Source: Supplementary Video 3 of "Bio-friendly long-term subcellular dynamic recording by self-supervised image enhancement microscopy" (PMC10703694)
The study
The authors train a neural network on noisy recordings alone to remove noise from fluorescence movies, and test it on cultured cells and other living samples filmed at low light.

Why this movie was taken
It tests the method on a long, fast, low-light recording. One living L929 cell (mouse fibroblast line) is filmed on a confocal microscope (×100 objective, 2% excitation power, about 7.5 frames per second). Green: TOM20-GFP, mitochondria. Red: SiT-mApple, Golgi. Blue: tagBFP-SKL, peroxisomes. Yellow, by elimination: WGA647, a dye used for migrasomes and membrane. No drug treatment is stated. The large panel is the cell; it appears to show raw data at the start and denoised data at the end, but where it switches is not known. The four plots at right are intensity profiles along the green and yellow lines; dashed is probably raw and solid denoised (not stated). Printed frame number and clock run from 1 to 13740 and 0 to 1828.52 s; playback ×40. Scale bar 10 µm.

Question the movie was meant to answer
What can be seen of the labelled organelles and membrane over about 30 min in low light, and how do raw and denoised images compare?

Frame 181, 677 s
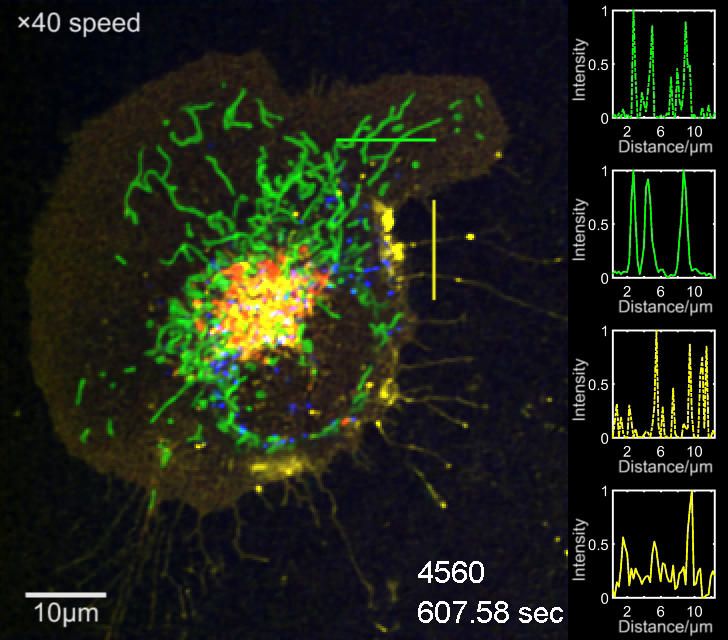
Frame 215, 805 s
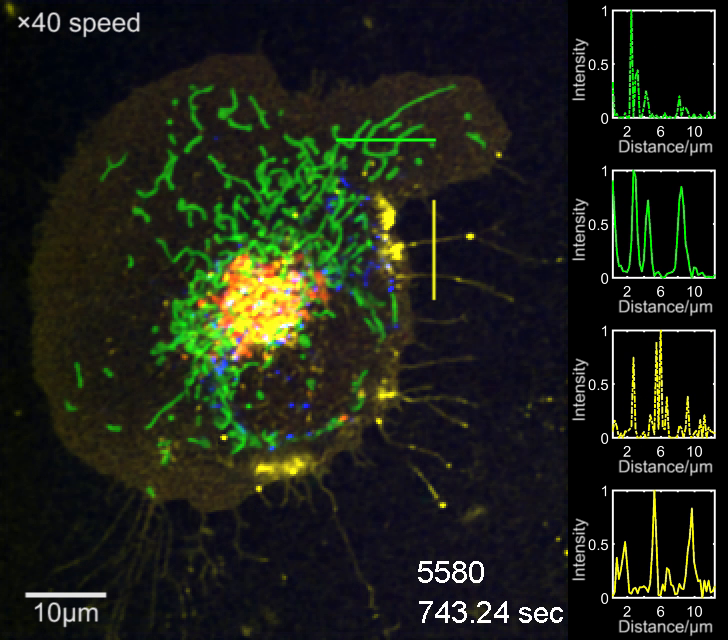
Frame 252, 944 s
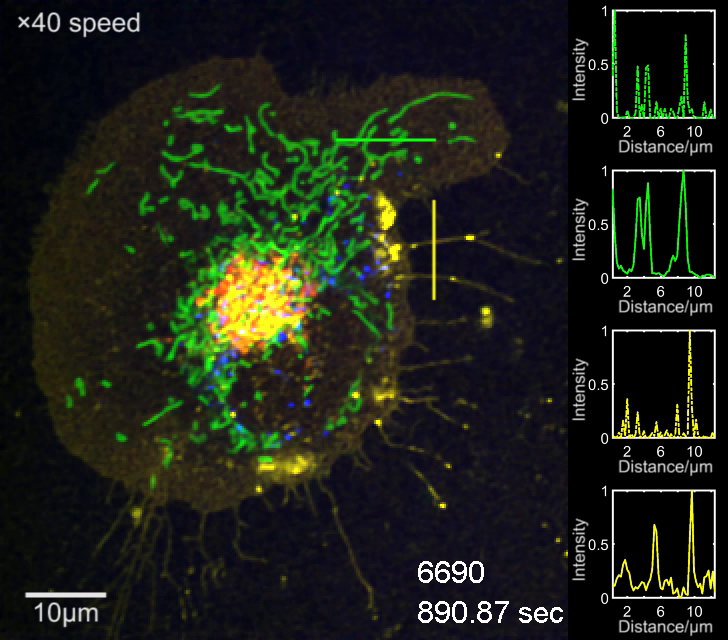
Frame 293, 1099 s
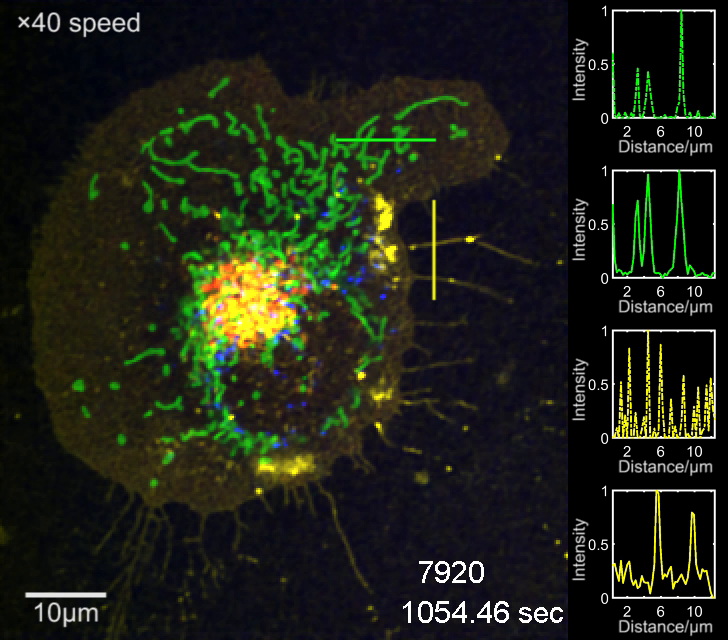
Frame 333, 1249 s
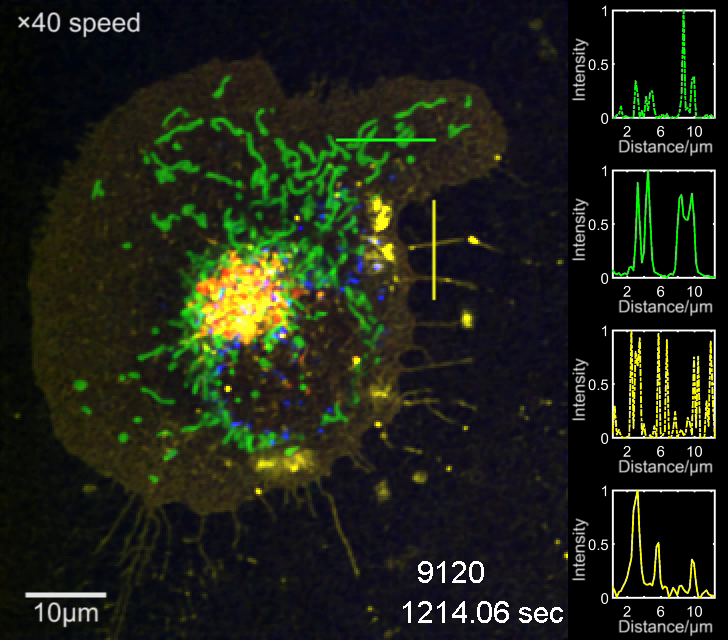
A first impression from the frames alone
Lamellar mitochondria go from long thin tubules to short, thicker bodies without obvious loss of mitochondrial material. Seen: the branched tubules and large arch present when the denoised view opens give way to short rods, hooks and near-round bodies. The shape change reverses only partly. My earlier measurements gave mean length falling from about 7.7 to 2.2 µm and width rising from about 0.7 to 1.0 µm, with most TOM20 area kept. Known: fission alone shortens mitochondria and need not widen them, while swelling, contraction or depolarization can thicken them. Inference: fission probably combines with a change in calibre, perhaps mild light or dye stress even at 2% excitation. This matters because the recording is meant to show gentle long-term imaging. Ordinary fluctuation, a focus change or denoiser broadening as signal bleaches could look the same.

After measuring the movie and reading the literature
Mitochondria shorten and partly thicken during dim filming
In one mouse fibroblast filmed for half an hour in dim light, the long thin mitochondria of the flat outer zone broke into shorter pieces and in places became thicker, keeping most of their labelled outer-membrane signal; why they did so was not tested.

The tests that would give a cause are missing: there is no unlit cell, no membrane-potential dye, no fission block and no second cell at this dose. What follows is a description of one cell in one movie.

The shortening is real. When the denoised view opens, the upper lamella carries long branched mitochondria, and averaged raw frames from earlier already show long tubules. By the end there are rods and hooks. Mean length per connected object halves at all three thresholds tried, for example 11.9 to 5.1 um.

The thickening is smaller and less even. Median cross-section width rises from 0.66 to 0.78 um, but in two of three subregions only; the crowded middle, with about half the points, does not change. A distance-transform width shows no net change at one threshold and a 10% rise at another. Few small objects become rounder. The first reader's figures therefore overstate the general change.

The order is suggestive. Fragment number and length change most before about 915-955 s, while cross-section width rises afterwards. Another width measure starts rising earlier, so a clean two-step account is not secure. In one patch, chosen by eye, TOM20 area and signal stay constant while length falls by a quarter. There a tubule breaks, recoils into a stub, and pieces gather into one thick body, which may be one organelle or several lying together. The patch partly reverses later. Over the whole lamella, area falls 15% and signal 18%, so some loss occurred.

Simple artefacts do not account for the widening well. Peroxisomes do not widen, dimming does not change width, and raw profiles on the one plotted line widen too. The denoised profile is slightly wider than the raw one, and late raw fields are not available.

Light or dye stress remains possible. Mitochondrial movement falls and peroxisome movement does not, although thicker bodies decorrelate less anyway. Against it, a long loop re-forms near frame 280. None of the four other movies with mitochondria shows the change clearly. The dose series shows slight widening in four of five panels without dose order, and long, slower recordings keep tubules by eye.

The paper shows single fission and fusion events and plots intensity, but not shape over time in what I could open. Fission followed by swelling, shortening and widening is known under light with a photosensitizer, and shortening with widening after uncoupling. What is left is a slow, unsensitized example, useful as a caution that steady brightness does not prove unperturbed mitochondria.

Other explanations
1. Denoiser broadening as signal fades (0.1 for the widening): against, plotted raw profiles widen too, dimming has no effect, peroxisomes stay narrow; for, denoised profiles are slightly wider than raw and the raw test is one line.
2. Focus change (0.1): against, peroxisomes and fibres do not widen; for, some loss from the plane could explain part of the 15-18% loss.
3. Ordinary fluctuation in one cell (0.35 as cause): for, loop re-formation near frame 280, patch partly reversing, long movies keep tubules; against, count and mean length do not recover by the end.
4. Side-by-side clumping read as thickening (0.4 as contributor): for, a check, and it too keeps projected area; the fat body's profile is flat, which does not separate the two.
5. Depolarization as main route (0.15): for, shortening with widening; against, uncoupler change takes minutes, without fission, with rings; near-round share here barely rises.
6. Crowding change biasing width: the early network merges tubules, which could hide or create width change (inference); it may explain the distance-transform result.
7. Stage temperature or pH: not testable.

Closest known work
Nearest: PMC10691360 (opened), HeLa with chlorin-e6 and light: fission and heightened dynamics, then swelling, then shortening and widening within about 2 min. Same kinds of change; differs in photosensitizer, dose and speed; its unsensitized controls did not change over 60 s.
PMC5762872 (opened): CCCP shortens and widens tubules without fission within 10 min, also in Drp1-knockout cells; differs in drug, rings and lack of fission.
PMC11853634 (opened): laser exposure with red mitochondrial dyes gives pearl-necklace mitochondria in fibroblasts; differs in shape, dye and power.
PMC12211560 (opened): cristae-area model of sphere-tubule shape; possible mechanism only.
PMC8718804, PMC10912813: abstracts only.
Left as new: only the slow time course in one TOM20-GFP L929 cell without added sensitizer, and one patch thickening at constant TOM20 area.

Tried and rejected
Defocus, dimming and denoiser broadening: tested, mostly rejected. Uniform thickening across the lamella: rejected, middle region unchanged. A clean two-step sequence: weakened by relative-threshold area/length. Rounding of small objects as a main feature: not supported, near-round share 0.28 -> 0.32. Volume gain from length x width squared (20.9 -> 28.2 in the patch): not claimed, since side-by-side tubules give the same number. Whole-frame green area includes the crowded core, and length-weighted object length was too noisy; neither was used.

